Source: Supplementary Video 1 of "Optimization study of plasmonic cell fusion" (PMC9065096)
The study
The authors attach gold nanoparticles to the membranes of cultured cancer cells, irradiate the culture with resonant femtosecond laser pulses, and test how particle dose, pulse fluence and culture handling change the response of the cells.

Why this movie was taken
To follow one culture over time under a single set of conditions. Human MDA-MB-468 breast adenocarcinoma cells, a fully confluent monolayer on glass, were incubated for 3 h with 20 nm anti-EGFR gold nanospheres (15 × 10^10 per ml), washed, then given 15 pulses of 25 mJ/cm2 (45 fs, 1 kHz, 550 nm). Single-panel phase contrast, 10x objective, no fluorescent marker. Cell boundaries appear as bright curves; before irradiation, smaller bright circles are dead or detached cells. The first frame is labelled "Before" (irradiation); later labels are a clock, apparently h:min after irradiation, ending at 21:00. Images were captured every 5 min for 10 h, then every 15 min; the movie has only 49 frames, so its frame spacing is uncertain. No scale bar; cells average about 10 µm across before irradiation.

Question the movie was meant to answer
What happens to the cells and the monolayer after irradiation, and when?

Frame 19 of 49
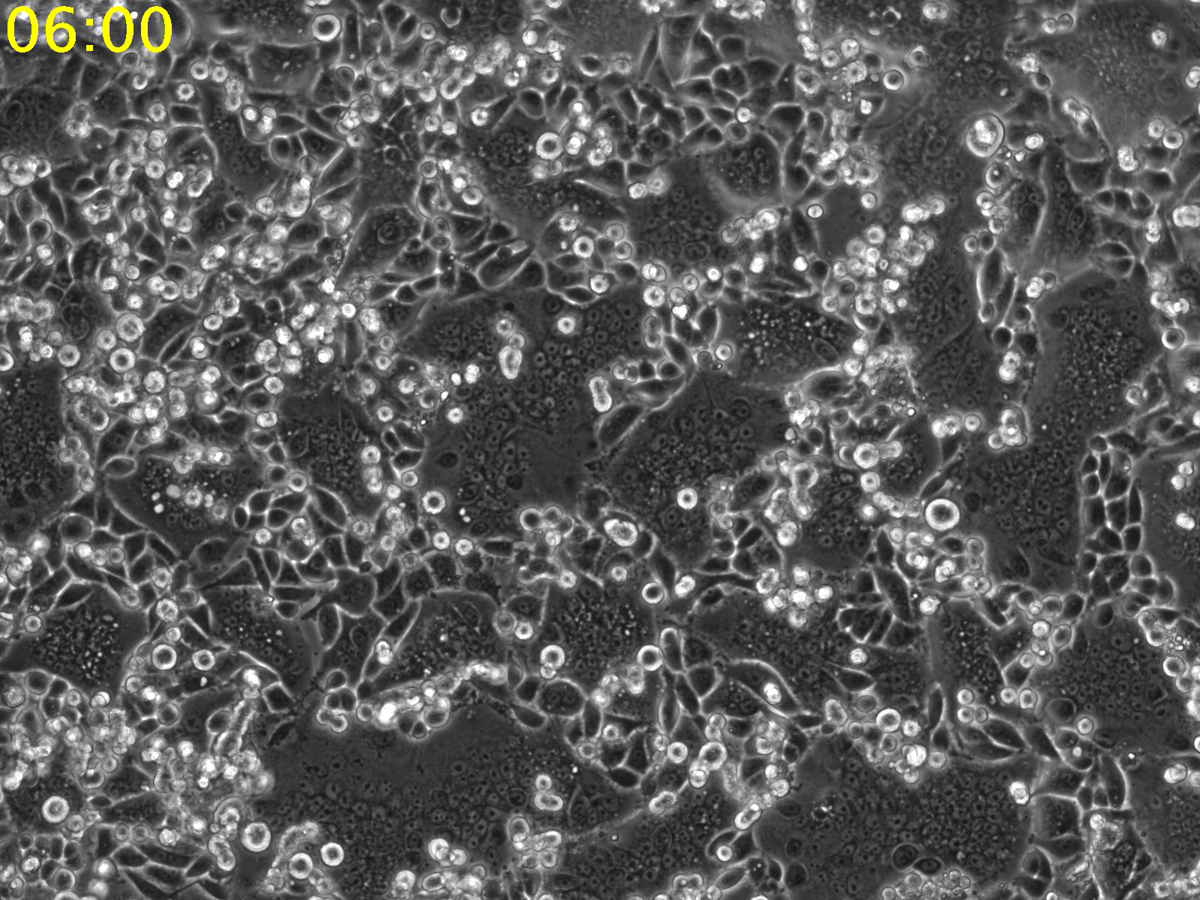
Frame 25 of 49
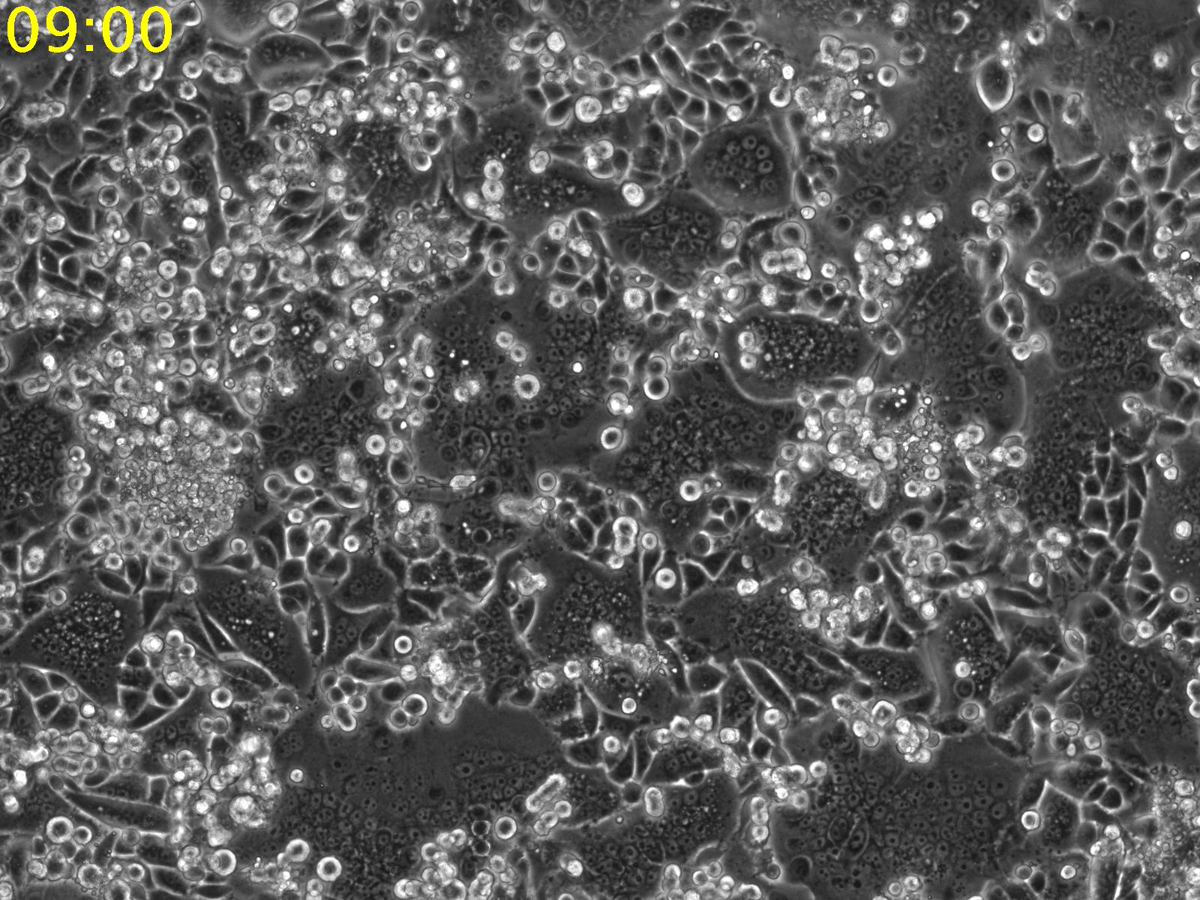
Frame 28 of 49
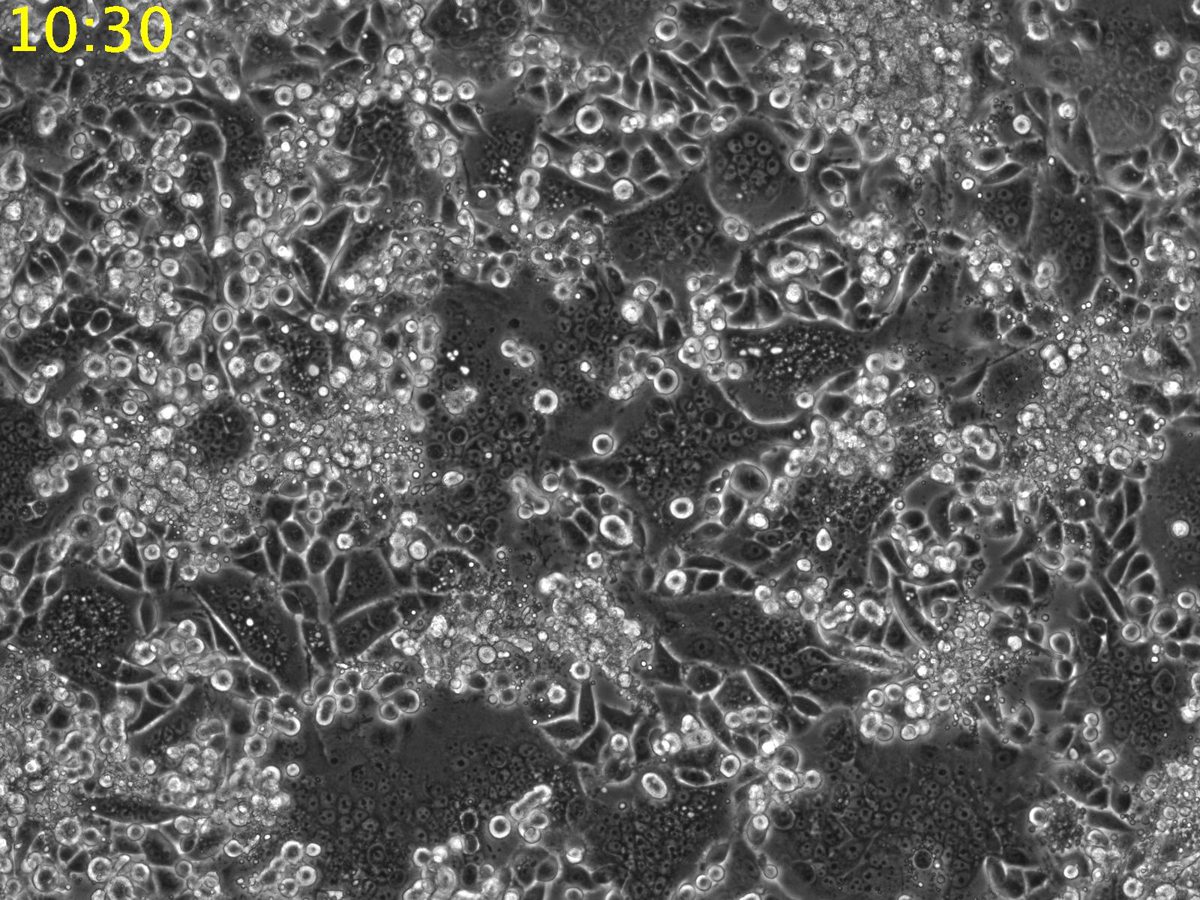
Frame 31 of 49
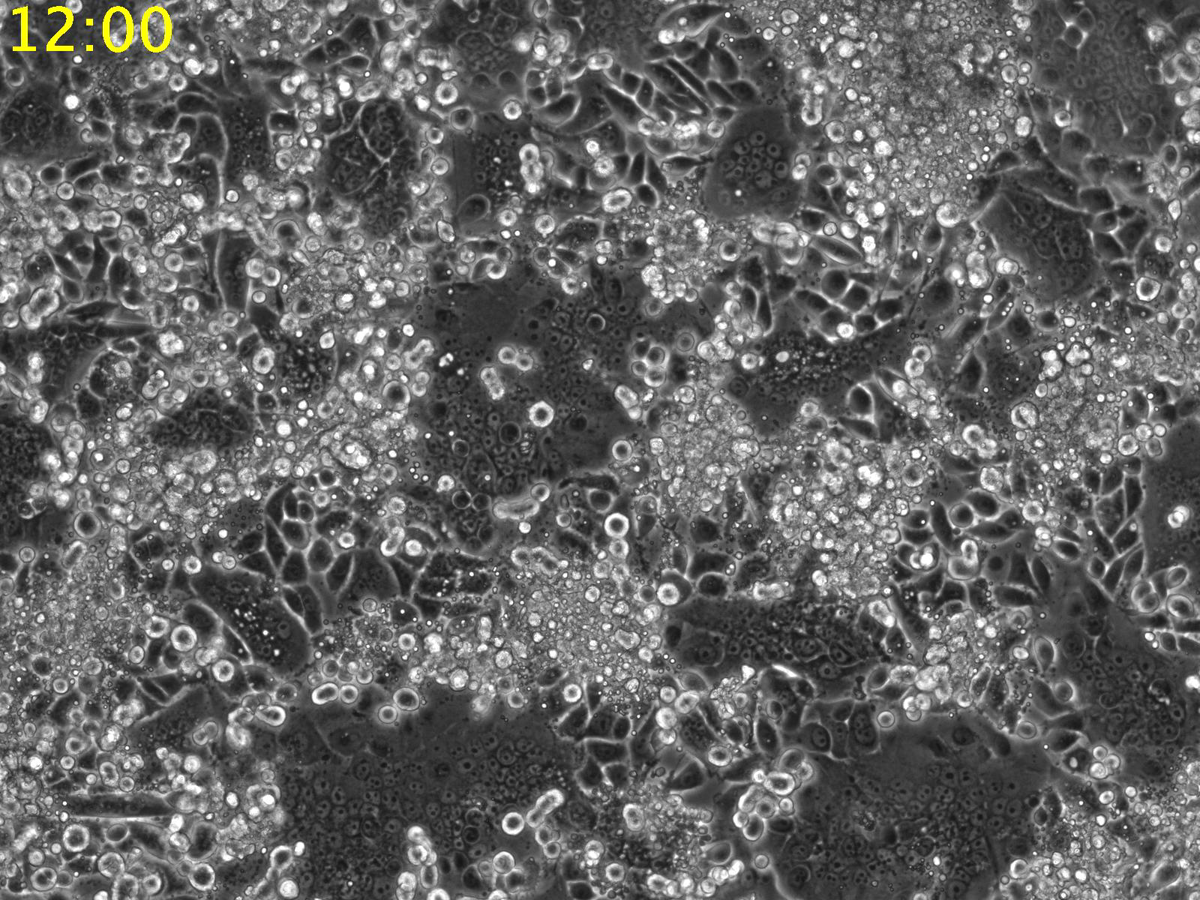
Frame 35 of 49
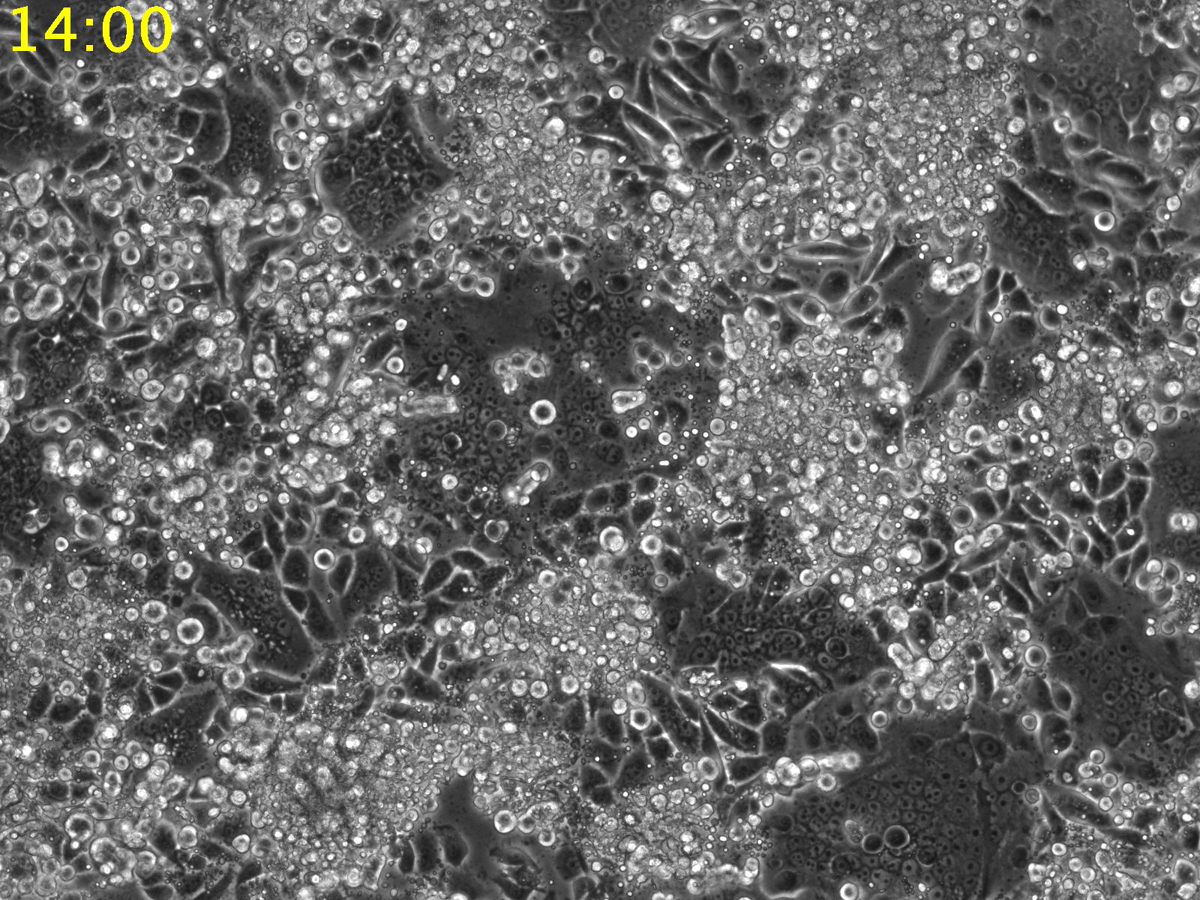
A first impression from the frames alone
Syncytia die as whole units, and a touching syncytium can survive. Seen: flat syncytia usually become refractile masses of granules and blebs within one 30-min interval. The left central syncytium keeps an intact edge while its touching partner breaks up by 12:00. The left member of the lower pair turns coarse throughout before it fragments. Inference: a lethal change (calcium, energy failure, caspases) may spread through shared cytoplasm and stop at a plasma membrane, so that one failing region commits many nuclei. One syncytium lost a lobe about 30 min before the rest, so failure can start locally.

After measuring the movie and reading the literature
Giant fused cells mostly collapse one by one
In one laser-fused culture, 12 of 21 outlined flat giant cells collapsed over most of their area within about an hour, each at its own time, and some touching giant cells outlived a neighbour, as expected if each is one cell inside one membrane; the cause was not tested.

What cannot be said comes first. The movie has 30-min frames and no reporter, so it cannot show a death signal, a front, or its arrest at a membrane. It is also one field of one culture, and the second movie has no giant cells to compare.

What is seen is narrower than first written, but real. From about nine hours after laser fusion, flat giant cells turn into bright, blebbing rubble, mostly one giant cell at a time. I copied the authors' 9 h outlines by hand onto the movie. Of 21 outlined cells, 4 survived and 17 lost area. Of the 17, 12 lost at least three quarters of their scored area within one frame of their own median time, 11 within two consecutive frames, and only 7 in a single frame. Five did not meet the test; on a second look two of those were a cell that had moved and an outline holding two bodies, one was slowly covered, and two stayed unresolved. Nearby patches agreed in timing in 68% of pairs inside a cell and 32% across cells. Drift is small, and no dead area reverted.

Neighbours give a mixed answer. In the touching central pair the right cell collapses at frame 31 and the left keeps its facing edge, though scattered parts of the survivor also turn bright later. Three of five neighbouring pairs were lost at least an hour apart, one of them only partly in contact; two went one frame apart. Neighbours were somewhat more alike than shuffled cells (0.32 against 0.18, p=0.085), so full independence is not shown. Two cells started locally: the lower-left one had a broken rim while the rest was coarse, and the right-hand one lost a lobe a frame early. Both took two intervals.

The biology is largely expected: a fused cell has one membrane and should die as one cell. The nearest paper opened filmed spike-induced syncytia rupturing and traced it to caspase-9 and gasdermin E (PMC8384103). Fusion-transmitted death is known for HIV Env (PMC4558497), and apoptotic waves for egg extract (PMC11237086). Here detachment, membrane failure and a travelling signal all remain possible.

The source paper, all five figures and its supplement, reports the decline as summed area and gradual loss. What is left as new is per-cell timing in virus-free, laser-made giant cells. In this field size did not predict death time, but one field cannot overturn the authors' statement. I score it a modest new case of a known kind.

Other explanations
1. Travelling lethal signal in shared cytoplasm (caspase, calcium, energy): about 30%, untested. For: local start in 2 cells. Against: no front resolved; most other events fill one or two frames.
2. Membrane failure or mechanical detachment of one sheet: about 45%, untested. For: the mass over R at fr 26 is rounder and smaller than the flat cell; the authors cite detachment. Against: BL coarsens in place first.
3. Culture-wide clock (medium, ROS, laser dose): about 15% as main cause; explains the 9-14 h window but not neighbours lost hours apart.
4. Death crossing borders: not excluded. 2 of 5 pairs went one frame apart; across-cell agreement 0.32 against 0.18 under shuffling (95% range 0.03-0.39, p=0.085), leaning against full independence.
5. Artefact (drift, debris): rejected for the clear cases; debris does distort the left-edge and C12 traces.
6. Size sets death time: no correlation on my rough outlines (Spearman 0.01, p=0.96 among dying; 0.24, p=0.29 with survivors). One field cannot overturn the authors' statement.

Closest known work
Nearest opened: PMC8384103, spike/ACE2 syncytia filmed growing, blistering and rupturing, through caspase-9/GSDME, blocked by ZVAD. Same: lytic death of syncytia about 12 h after fusion. Differs: viral fusogen, mechanism tested; its text does not time touching syncytia (its movie not seen). 
PMC9065096 (source, opened): same movie, death reported as summed area. 
PMC4558497 (passages opened): HIV-Env syncytial apoptosis and 'contagious apoptosis' by fusion; molecular and viral. 
PMC11237086 (passages opened): apoptotic trigger waves in Xenopus egg extract; not syncytia. 
PMC6070779, PMC6931088, PMC10940750: search openings only.
Left as new: per-cell timing in a virus-free, laser-fused monolayer, with some touching giant cells lost hours apart.

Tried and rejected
Drift, repeated frames, focus as causes. Debris sweeping over live cells, for the clear cases (no reversals). Size dependence: none found. T18 and Sack as piecemeal deaths: re-read as a moved cell and two bodies, a judgement made after the score, so they are kept out of the 12. Left-edge stays a counterexample or debris cover; L20 and C22 unresolved. Right arm of C12: debris from C22. A front speed could not be measured. My first count of automatic events (15, 14) was wrong; a check lists 16, 15 in frames 24-35.

